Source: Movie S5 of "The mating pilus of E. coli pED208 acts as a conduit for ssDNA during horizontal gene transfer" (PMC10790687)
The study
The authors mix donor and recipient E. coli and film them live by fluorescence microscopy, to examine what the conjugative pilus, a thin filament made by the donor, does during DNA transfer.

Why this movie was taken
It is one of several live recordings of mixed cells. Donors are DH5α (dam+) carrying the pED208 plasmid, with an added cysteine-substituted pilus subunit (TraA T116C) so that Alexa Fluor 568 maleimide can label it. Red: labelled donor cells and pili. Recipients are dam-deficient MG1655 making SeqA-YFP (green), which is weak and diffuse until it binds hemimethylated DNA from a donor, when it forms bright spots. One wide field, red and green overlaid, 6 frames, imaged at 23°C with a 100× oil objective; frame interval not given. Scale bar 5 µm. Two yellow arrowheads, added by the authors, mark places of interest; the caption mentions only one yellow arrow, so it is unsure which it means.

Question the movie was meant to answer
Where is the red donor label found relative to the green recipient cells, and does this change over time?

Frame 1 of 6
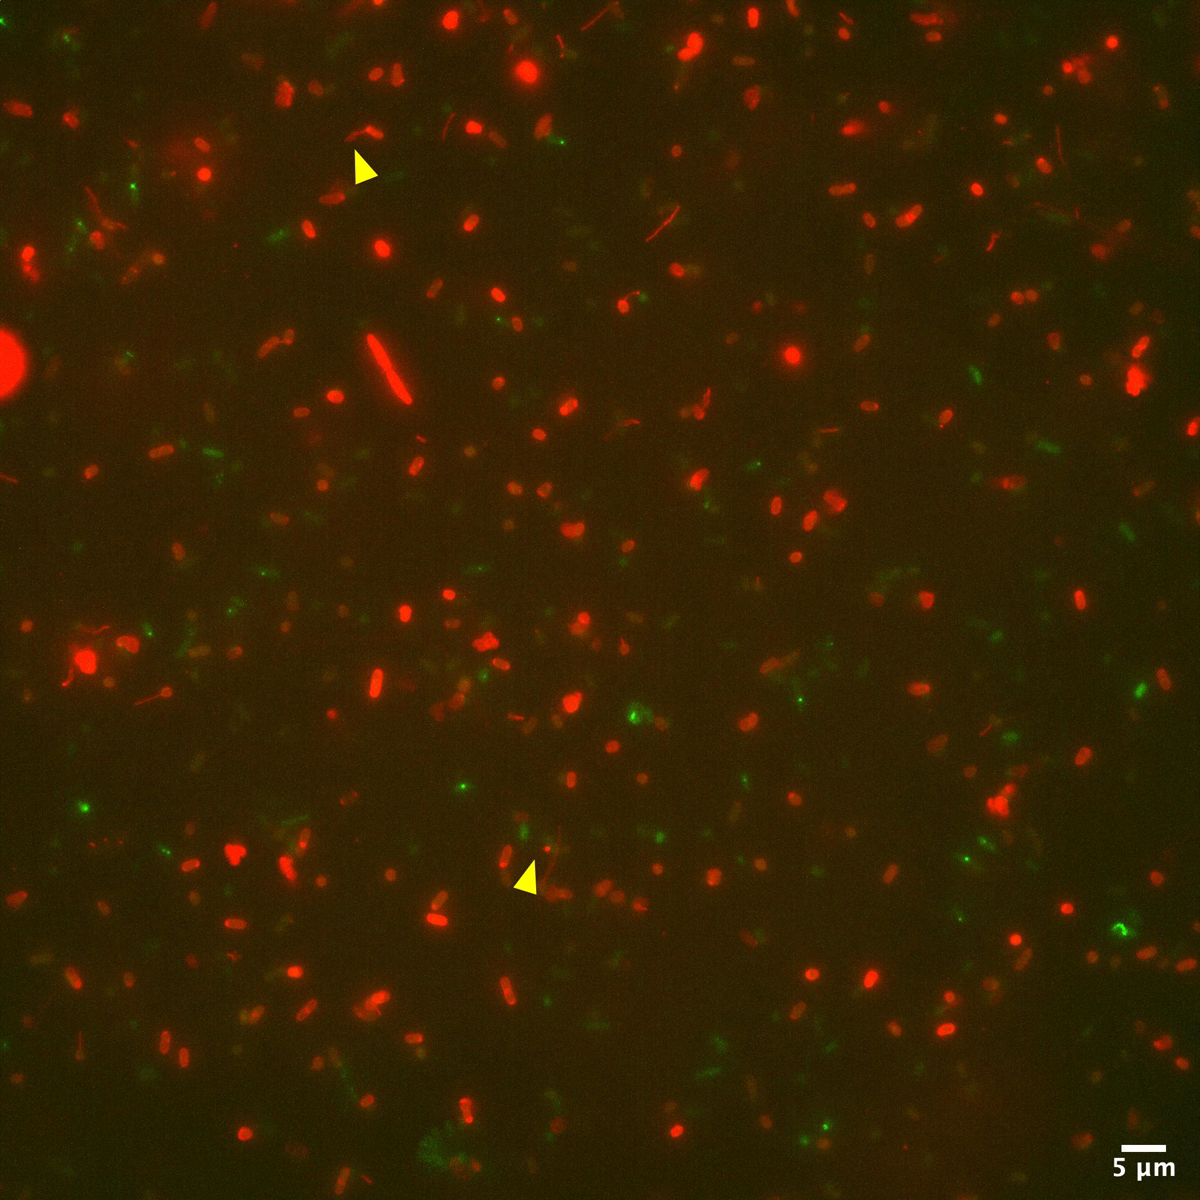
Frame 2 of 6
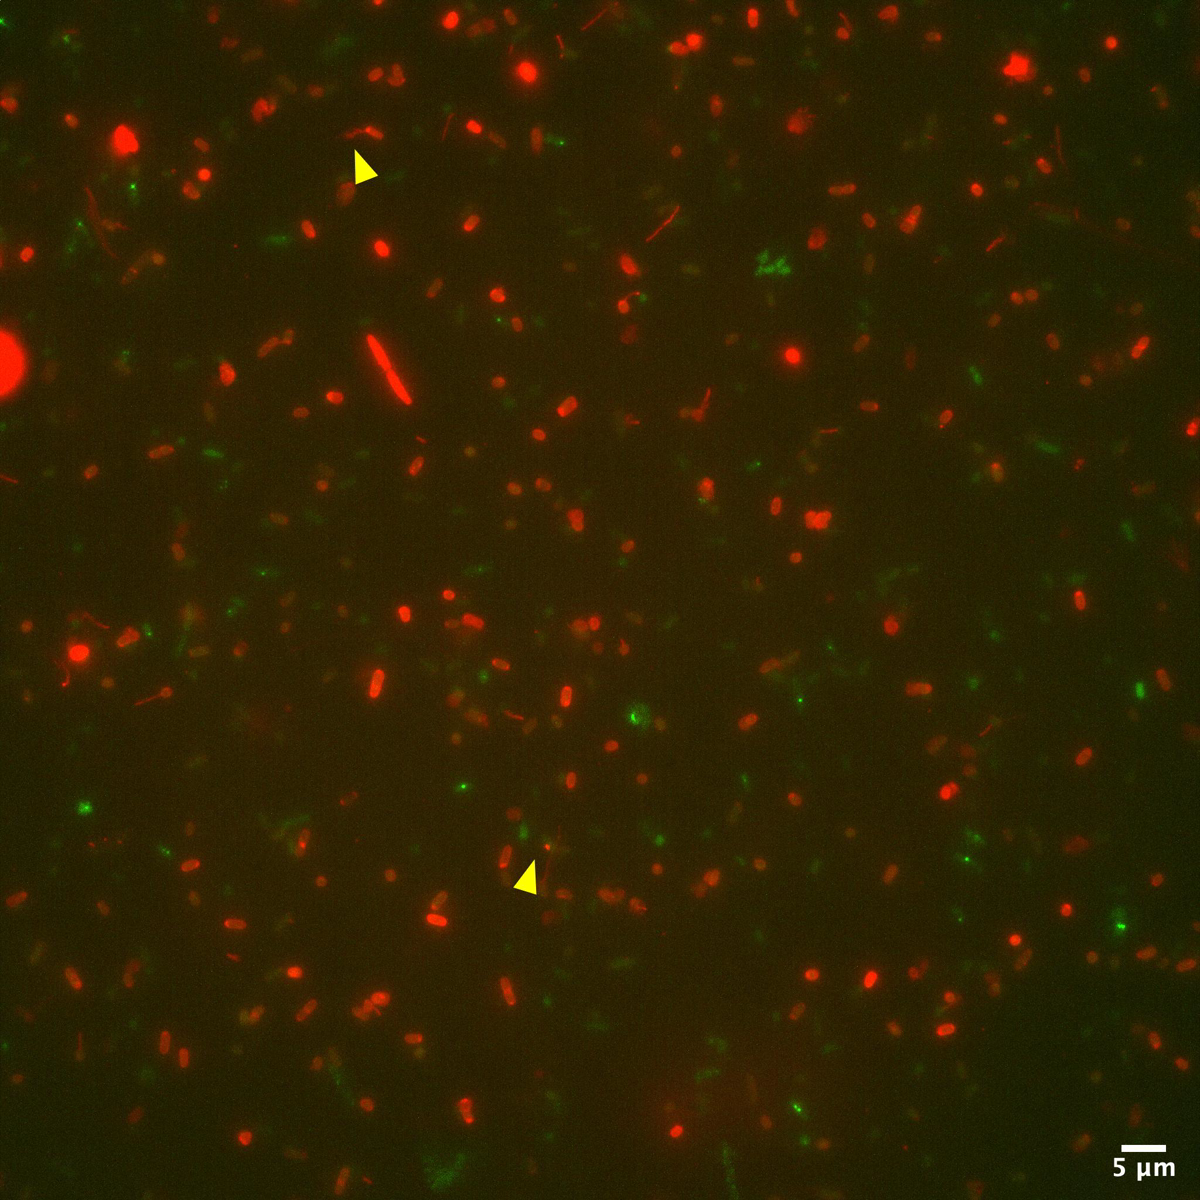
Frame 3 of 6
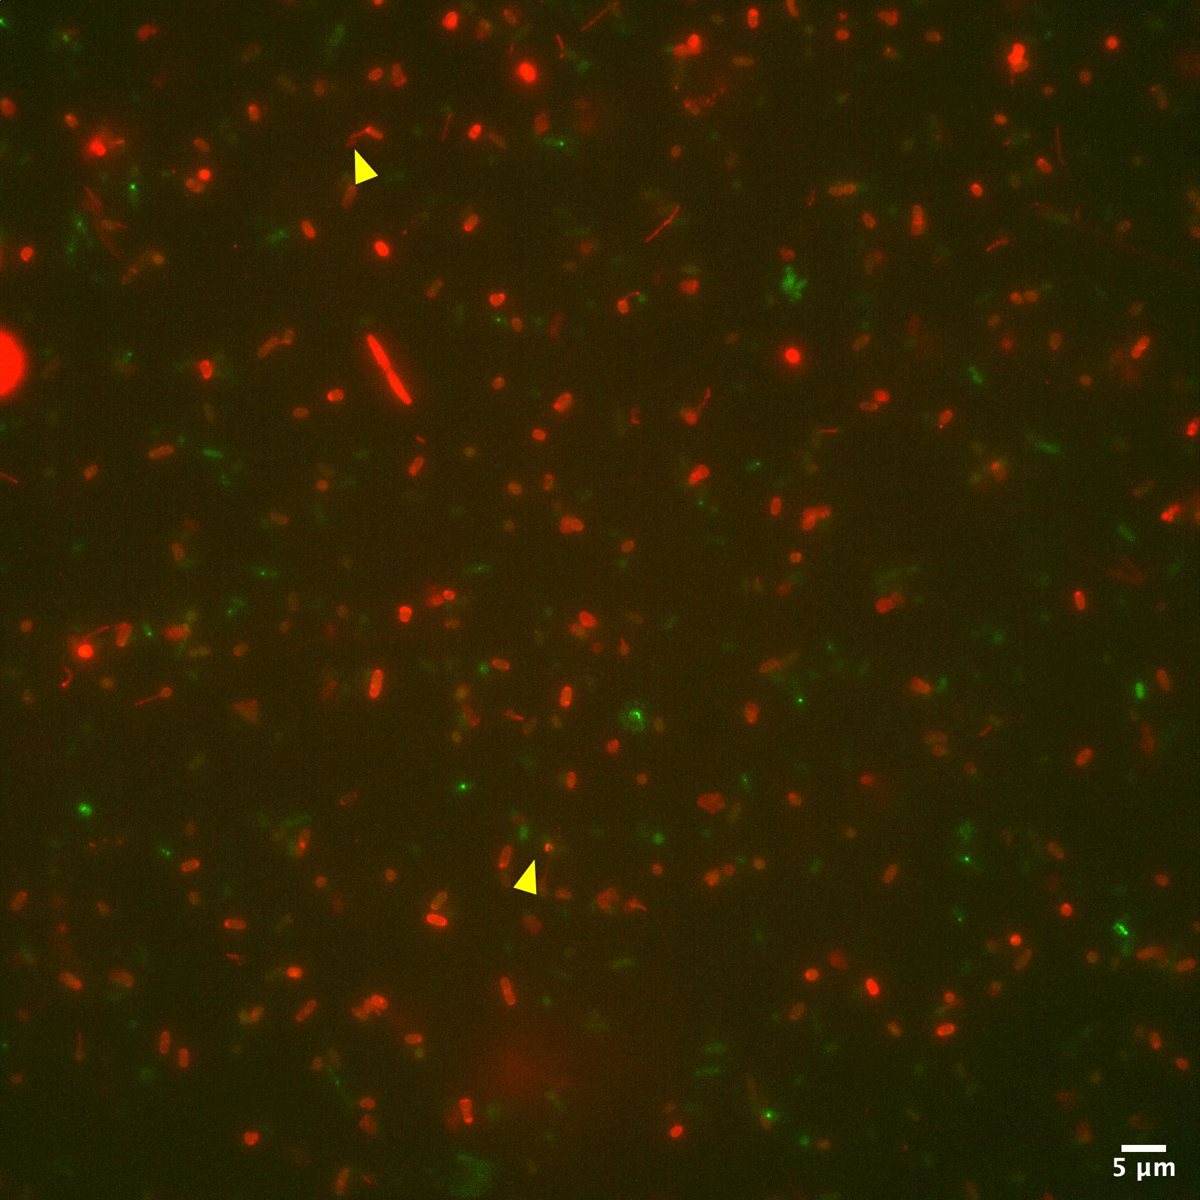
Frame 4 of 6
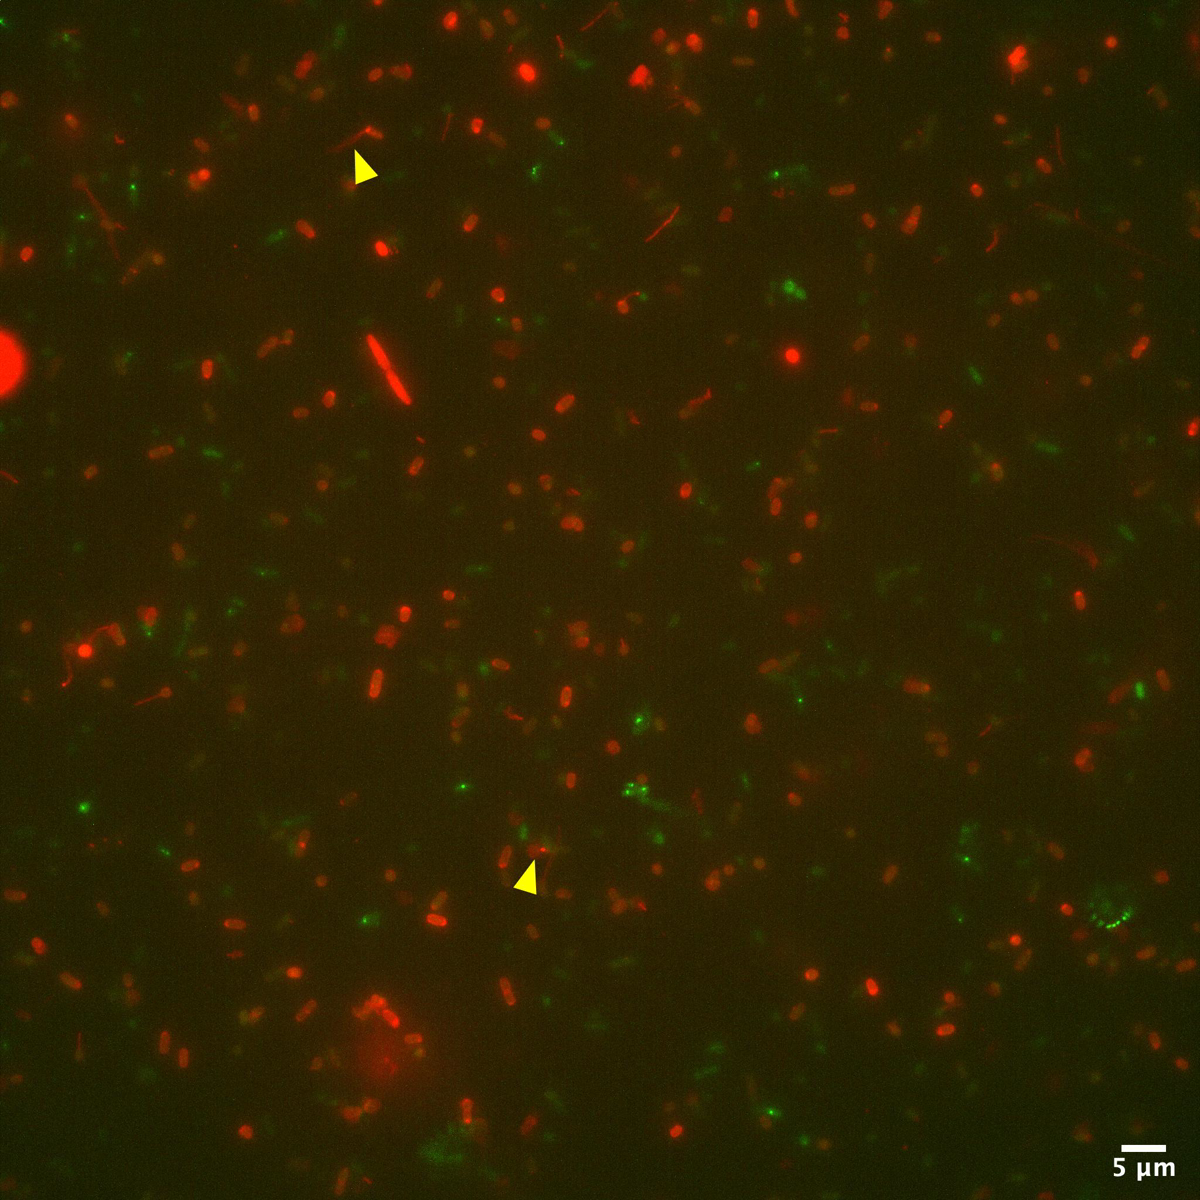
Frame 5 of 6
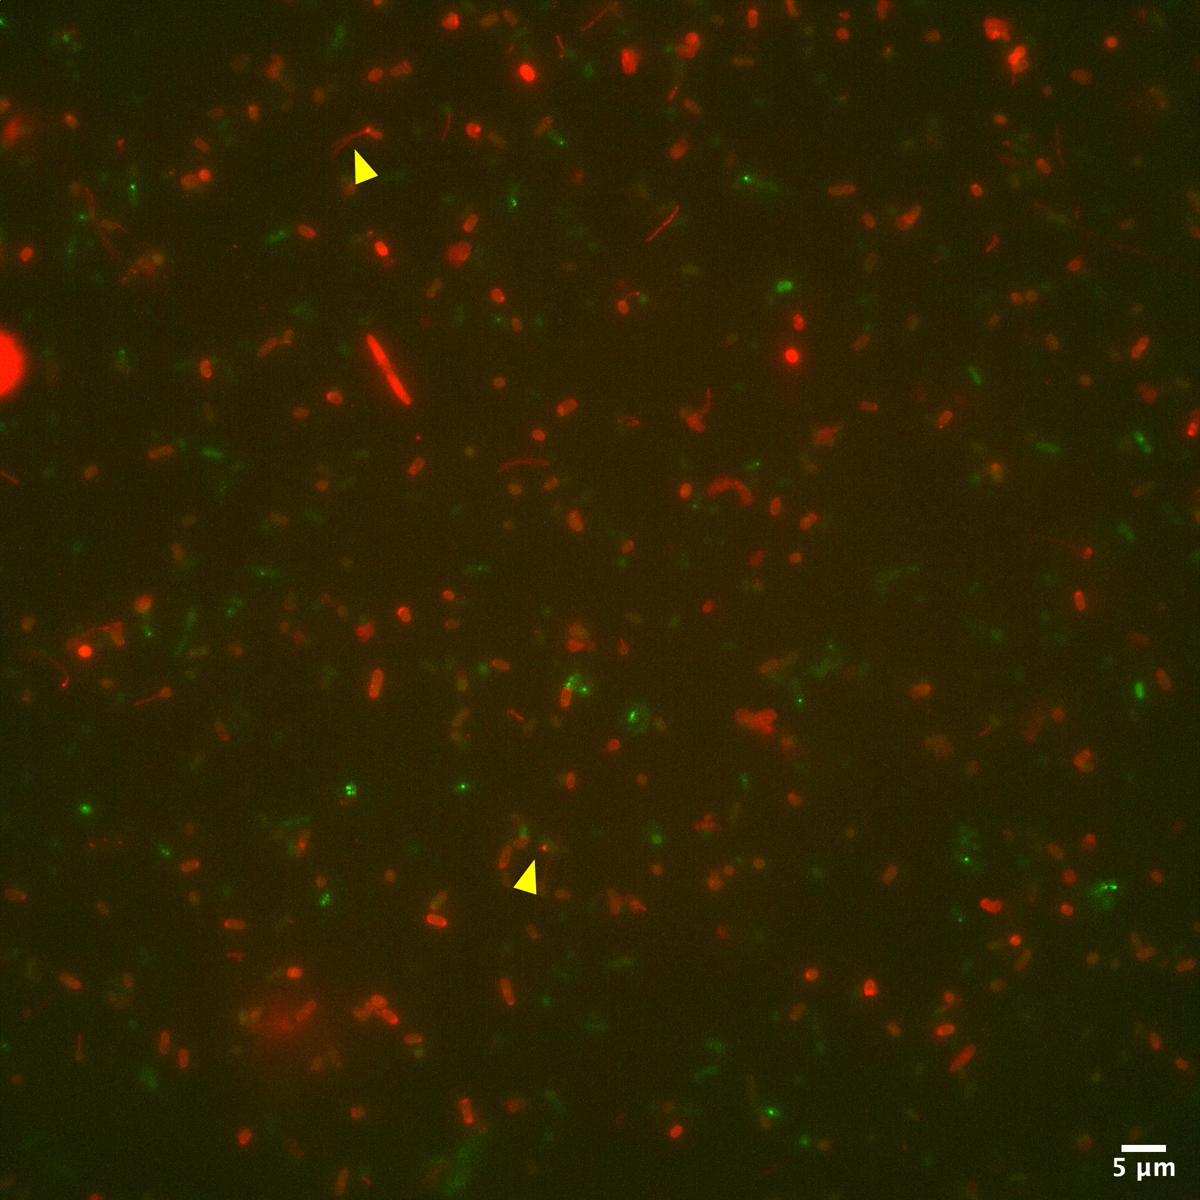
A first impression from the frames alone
A compact spot of labelled pilin stays beside one recipient while donor bodies around it come and go. Seen: the spot is present in all six frames, within about 1 µm of the same dim recipient. Donor bodies beside it change, most clearly in frames 2, 4 and 5, so no neighbouring donor body obviously carries it. It wanders by a few tenths of a µm to nearly 1 µm, more than most other compact donor-label spots. Inference: it could be a pilus fragment or tip loosely held on the recipient, or pilin that has entered the recipient. A retained piece of pilus after mating would be unexpected if pili simply retract into the donor. Its arrival was not recorded, and overlap in depth remains possible.

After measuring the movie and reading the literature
Red pilus spot lingers beside a recipient bacterium
One bright dot of labelled pilus protein stays beside one recipient bacterium in all six frames; the authors had already marked it with an arrow, and similar dots in two other recordings turned out to be ends of pili, so it is probably a pilus tip or fragment, though attachment is not proven.

What is not shown comes first: nothing here proves that the red spot is attached to the recipient. The two share a slow leftward drift, but once that trend is removed their motions are unrelated (r -0.01; steps r 0.28), and the spot's largest jump comes in the frame when a donor body sits beside it.

F-type donors extend thin retractile pili, and here pili and donor bodies carry a red label. The first reader noticed a compact red spot staying beside one dim green recipient. That is real: one spot, one recipient, six of six frames, within about 0.65 µm of the cell's centre. The field drifts by at most 0.15 pixel, yet the spot moves a net 0.84 µm, while the other six persistent compact spots move 0.06-0.15 µm. A donor body touches it in one frame only, frame 4, so no visible body carries it throughout; frame 2, which the reader listed, shows none touching it.

A lone spot need not be a leftover. In both other recordings that I examined by eye, one similar spot at the edge of a cell proved to be part of a pilus. In Movie S7 it sits alone for about ten frames, then a long pilus appears reaching to a distant cell. In Movie S4 it sits near a cell end from about frame 6 and is joined to a long filament from about frame 12. Bright-field contrast changes in S7, which suggests, by inference, a change of focus or tilt. In the movie under study a faint filament also skirts the recipient, but its lower part does not move with the spot.

The best reading is therefore pilus material at or near the recipient, more probably the end of a pilus at another depth than a detached fragment. Overlap in depth remains a serious rival: with 7-15 compact spots per frame, a fraction of one would lie this near a recipient by chance, and the authors chose this example. "Retained after mating" and "entered the recipient" go beyond the data, and the paper sees no significant pilin signal in recipient membranes.

The finding is largely the authors' own. Their legend says that the arrow marks a red punctum colocalized on a recipient, with a donor seen pulling itself in. Figures 1-3 and Supplementary Figures 4-5 do not plot it. Later work shows detached F-pilus fragments, and earlier work infers stable pilus-recipient connections. What is left is tracking of a single spot. A z-stack with a recipient membrane marker would decide.

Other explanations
1. Overlap in projection, or a spot tethered nearby but not to this cell, about 25% (raised after). For: no frame-to-frame co-motion; the largest jump coincides with the donor's visit; about 3% of random cell-free positions have as much green nearby (target 12.8 and 17.3, 95th percentiles 9.3 and 8.6, 99th 21.5 and 22.3), so among 7-15 isolated compact spots per frame 0.2-0.5 such cases are expected, and the authors picked this one. Against: shared leftward drift, stays within about 0.65 µm.
2. Part of the faint filament beside the recipient, about 5%. For: it passes within about 1 µm. Against: its lower part (row 864) stays within 2 px in frames 2-6 while the spot moves 7 px.
3. Pilin inserted in the recipient envelope, about 3%. Against: no red outline, and the paper calls it unlikely.
4. Dye aggregate or vesicle, about 2%; no dye-only movie to test it.
Drift and duplicated frames are rejected.

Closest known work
Nearest: PMC10790687 (source, opened): same spot marked and described. Left as new: only the measured persistence (6 of 6 frames) and mobility of 1 spot.
PMC13463995 (opened, passages; 2026): maleimide-labelled F pili, with detached F pili and fragments in the milieu; same kind of object, but in the passages read not described as kept on a recipient.
PMC10076315 (opened, passages): infers a highly stable pilus-recipient connection from bulk mixing assays; no labelled remnant followed.
PMC12258729 (opened, passages): pilus usually retracts, can be a conduit at a distance; about surface exclusion.
PMC9849209 (abstract only): live F plasmid transfer, DNA rather than pilin.
PMC2582581 (Clarke 2008): could not be opened; lead only.

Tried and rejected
Co-motion as proof of attachment: shared trend only, fails after detrending. Automated spot screen in S1 and S6: invalid, since the 10 candidates are mainly bright-field cells. Drift (at most 0.15 px) and duplicate frames (mean differences 3.4-4.7 grey levels): rejected. Focus change within S5: fixed-spot widths nearly constant. Spot carried by the nearby filament: lower filament does not move with it. Mask bias in recipient tracking: at most 0.2 px. Retention after mating and pilin entry: not demonstrated. Frame interval: the legend's time statement is ambiguous, so no speeds are given.

